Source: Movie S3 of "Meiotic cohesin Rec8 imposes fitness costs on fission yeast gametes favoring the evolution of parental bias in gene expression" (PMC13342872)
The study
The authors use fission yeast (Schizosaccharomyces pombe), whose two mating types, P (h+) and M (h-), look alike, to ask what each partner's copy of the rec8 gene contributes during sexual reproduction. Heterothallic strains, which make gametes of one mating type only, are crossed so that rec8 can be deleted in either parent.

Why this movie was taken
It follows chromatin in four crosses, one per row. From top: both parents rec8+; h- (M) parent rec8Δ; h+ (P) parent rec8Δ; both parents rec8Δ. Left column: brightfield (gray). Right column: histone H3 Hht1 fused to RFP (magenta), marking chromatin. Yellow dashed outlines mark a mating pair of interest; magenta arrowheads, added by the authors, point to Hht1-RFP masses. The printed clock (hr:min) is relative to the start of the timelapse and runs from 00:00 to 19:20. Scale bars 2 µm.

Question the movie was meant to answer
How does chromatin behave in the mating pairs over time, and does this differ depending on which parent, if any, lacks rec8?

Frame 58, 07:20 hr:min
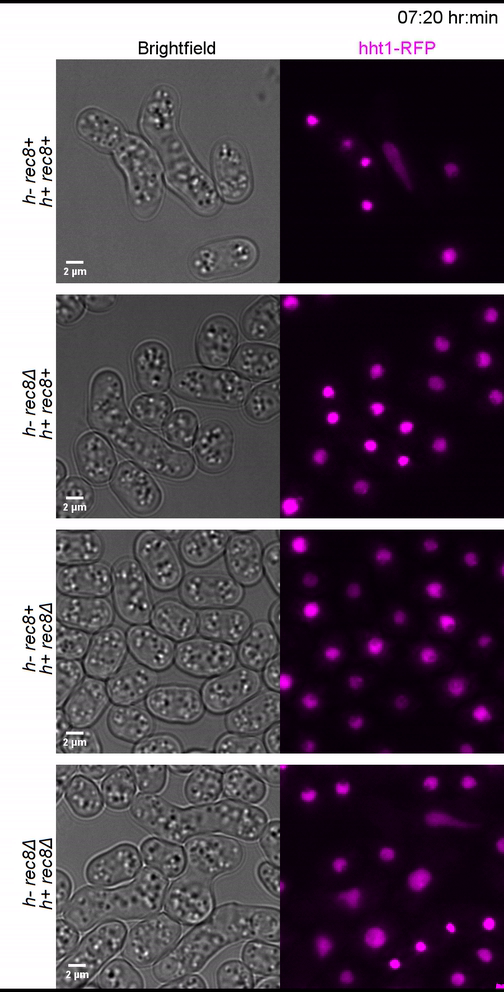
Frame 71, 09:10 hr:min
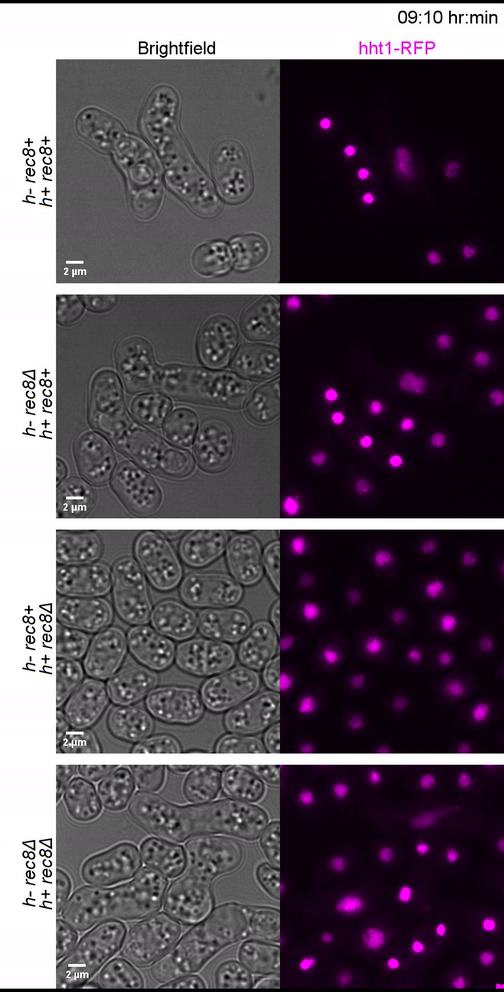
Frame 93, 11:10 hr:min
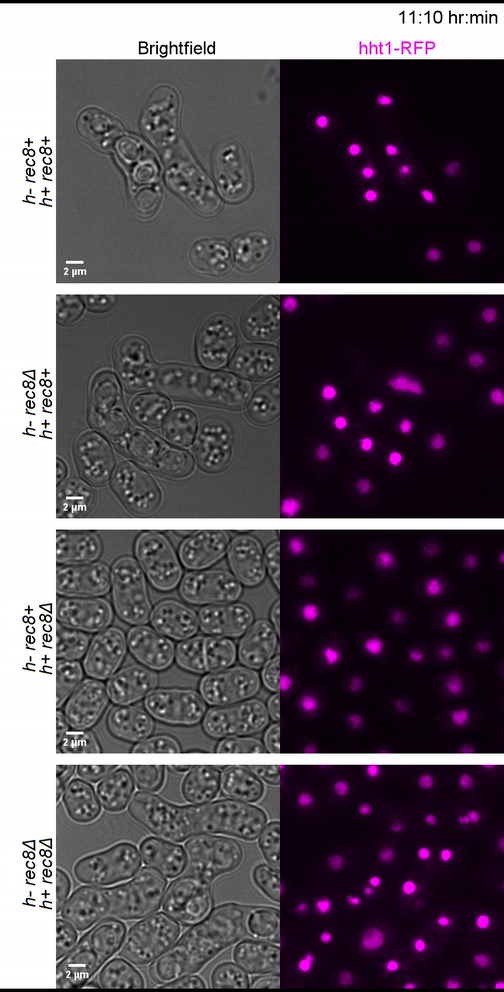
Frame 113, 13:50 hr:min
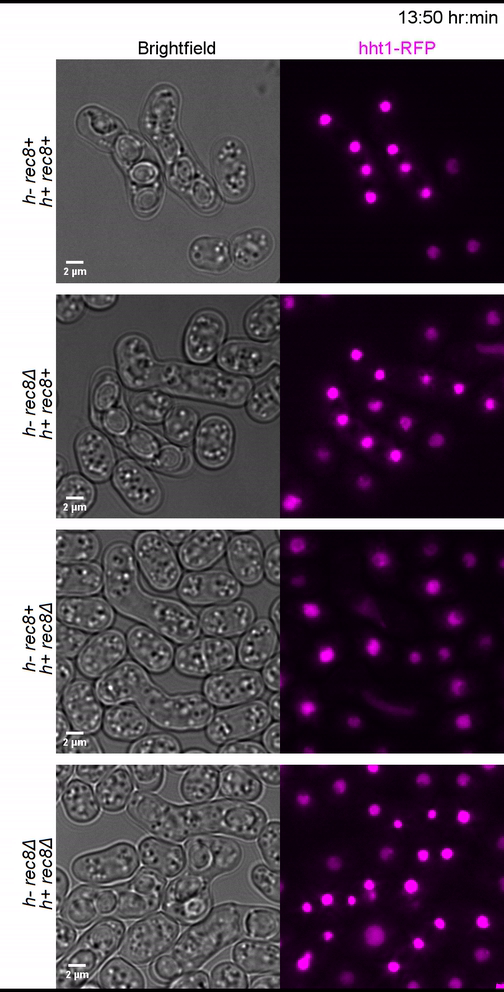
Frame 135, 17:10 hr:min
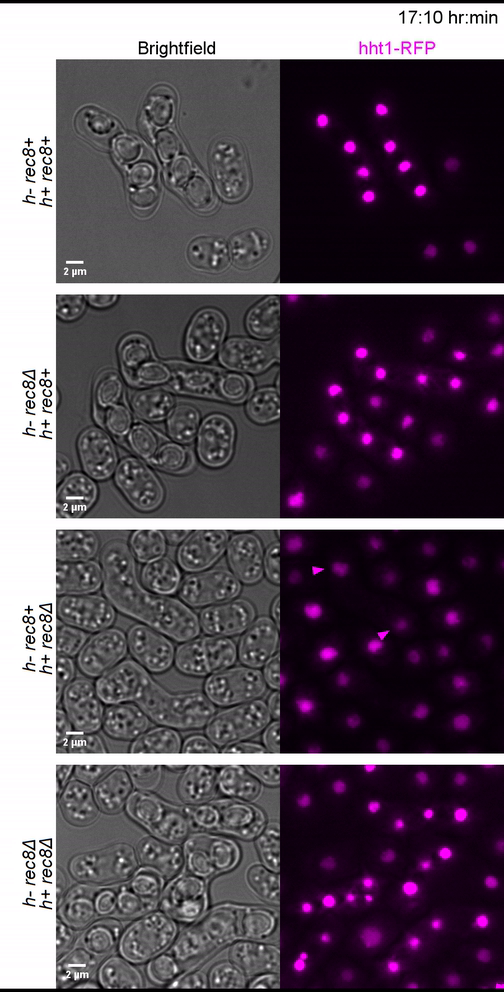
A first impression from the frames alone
Chromatin masses separated at the second division coalesce again, bringing the count back toward four. Seen: the upper zygote breaks into about five masses around 10:40–11:00. The two nearest one end touch by 11:30 and look like one elongated mass at 12:30, then one large bright mass at 13:20. In the marked pair, two adjacent small masses at 11:30 look like one by 12:30. An earlier zygote's speck also vanished into or behind a neighbour. Repetition in the same cross argues against a single chance overlap. Inference: laggards may be recaptured by a nearby nucleus through nuclear envelope fusion or enclosed by the same forespore membrane. This would hide missegregation from a final count and could rescue lost chromosomes.

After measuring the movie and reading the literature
Stray chromatin seems to rejoin a neighbour
In yeast zygotes lacking the meiotic cohesin Rec8, three of five small chromatin pieces followed beside a larger mass came to look like one round body with a neighbour about 1.5-2 hours after the second meiotic division, although a two-dimensional movie cannot prove that they truly joined.

What cannot be tested comes first: the movie has no depth series and no envelope or forespore membrane marker, so true joining is not proven. I also ran no simulation of chance overlap and no full census of fragments.

What is seen is that 3 of 5 small chromatin pieces followed beside a larger mass, all in zygotes lacking Rec8 from both parents, come to look like one round body. The three were picked by the first reader, so this is not a rate.

In the upper zygote the second division starts at 10:40. One small mass is first about 2.9 µm from the outermost mass, then about 1 µm from it for over an hour, and by 12:40 there is one lasting round body. Its axis ratio falls from about 1.5 to 1.05 with raw signal near 34-36 thousand on both sides. In the marked pair a bilobed mass is round from 12:10, and the authors' arrowheads go from six to five. In an earlier zygote a faint speck is gone by 06:40. All finish 1.5-2 h after the second division.

Several results weigh against true joining. Two pieces did not join, and one of them nearly overlapped its neighbour and separated again. Signal rose for over an hour before the merger, the fitted total rose about 15% across it, and the single-body fit worsened again later. The faint third case has no useful flux test. Neither Movie S7 nor S8 showed merging, though these are weak negatives.

I still favour chromatin joining a neighbour, at about 55%, over lasting overlap in depth, at about 35%. The mechanism is untested. The envelope is reported to stay intact in anaphase II, so a lobe may never have left its nucleus. This suits the pair, which was one unresolved blob at 11:00.

The wider claims are weak. The upper zygote ends with four masses that differ more than twofold, the pair ends with five, and the authors scored any uneven division. Chromosome rescue was not tested.

The paper reports uneven, aberrant masses; no mention of rejoining was found in the passages read. The nearest opened paper follows normal meiosis II with a histone marker and shows no laggards there. Reincorporation of micronuclei is known in human cells from an abstract only. What would be new is its occurrence in rec8Δ spores, if z-stacks with envelope and membrane markers confirm it.

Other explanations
(a) Lasting overlap in depth, or two nuclei unresolved within one spore: about 35%. For: panels are single sections or projections, overlap would also conserve signal, and one fragment in the same ascus did overlap and re-separate. Against: three cases stay single and become rounder while spores shift.
(b) Loss of the small mass by defocus or fading: about 7%. Merged signal exceeds the large mass alone in the upper zygote; for the faint third case it cannot be excluded.
(c) Display or held-frame artefact: about 3%; the change is progressive over distinct frames.
(d) Fusion of two sealed nuclei, a subset of the best reading: about 12%. Not separable here from a lobe drawn back along a neck.

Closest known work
Nearest opened: PMC7712896 (passages). Same: Hht1-mCherry-marked meiosis II in fission yeast; nuclear protein leaves in anaphase II and is back after the division; the forespore membrane grows along the envelope. Differs: no laggards or rejoining in those passages. Left as new: the apparent joining of 3 of 5 fragments in rec8Δ, if real.
PMC4735346 (opened in passages): envelope and pores intact in anaphase II; no fate of laggards in those passages.
PMC1931489 (opened in passages): lagging chromatids in pcs1/mde4 mutants, mitosis and meiosis II; later fate not given there.
PMC7827777 (opened, keyword search): only a general statement on lagging chromosomes returned.
PMC13342872 (source, opened in passages): uneven masses, rejoining not described.
PMC7502055 (not opened, abstract only): in HeLa cells a minority of micronuclei is reincorporated during mitosis. The label 'known kind' rests on this abstract, not on an opened paper.
PMC6823302, PMC8061692: search results only.

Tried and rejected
Held-frame artefact: rejected. Simple loss of the small mass: rejected for the upper zygote, not for the third case. A general return to four: rejected, the marked pair ends at 5. Hiding of errors: not supported; the upper zygote's four final masses measure about 20, 14, 16 and 34 (apertures of 8-10 px and saturation make these approximate) and unevenness is scored. Repeat in S7 and S8: not found. Two-Gaussian fits after merging are degenerate and were not used to claim one or two bodies. Not run: chance-overlap simulation, full census of fragments.

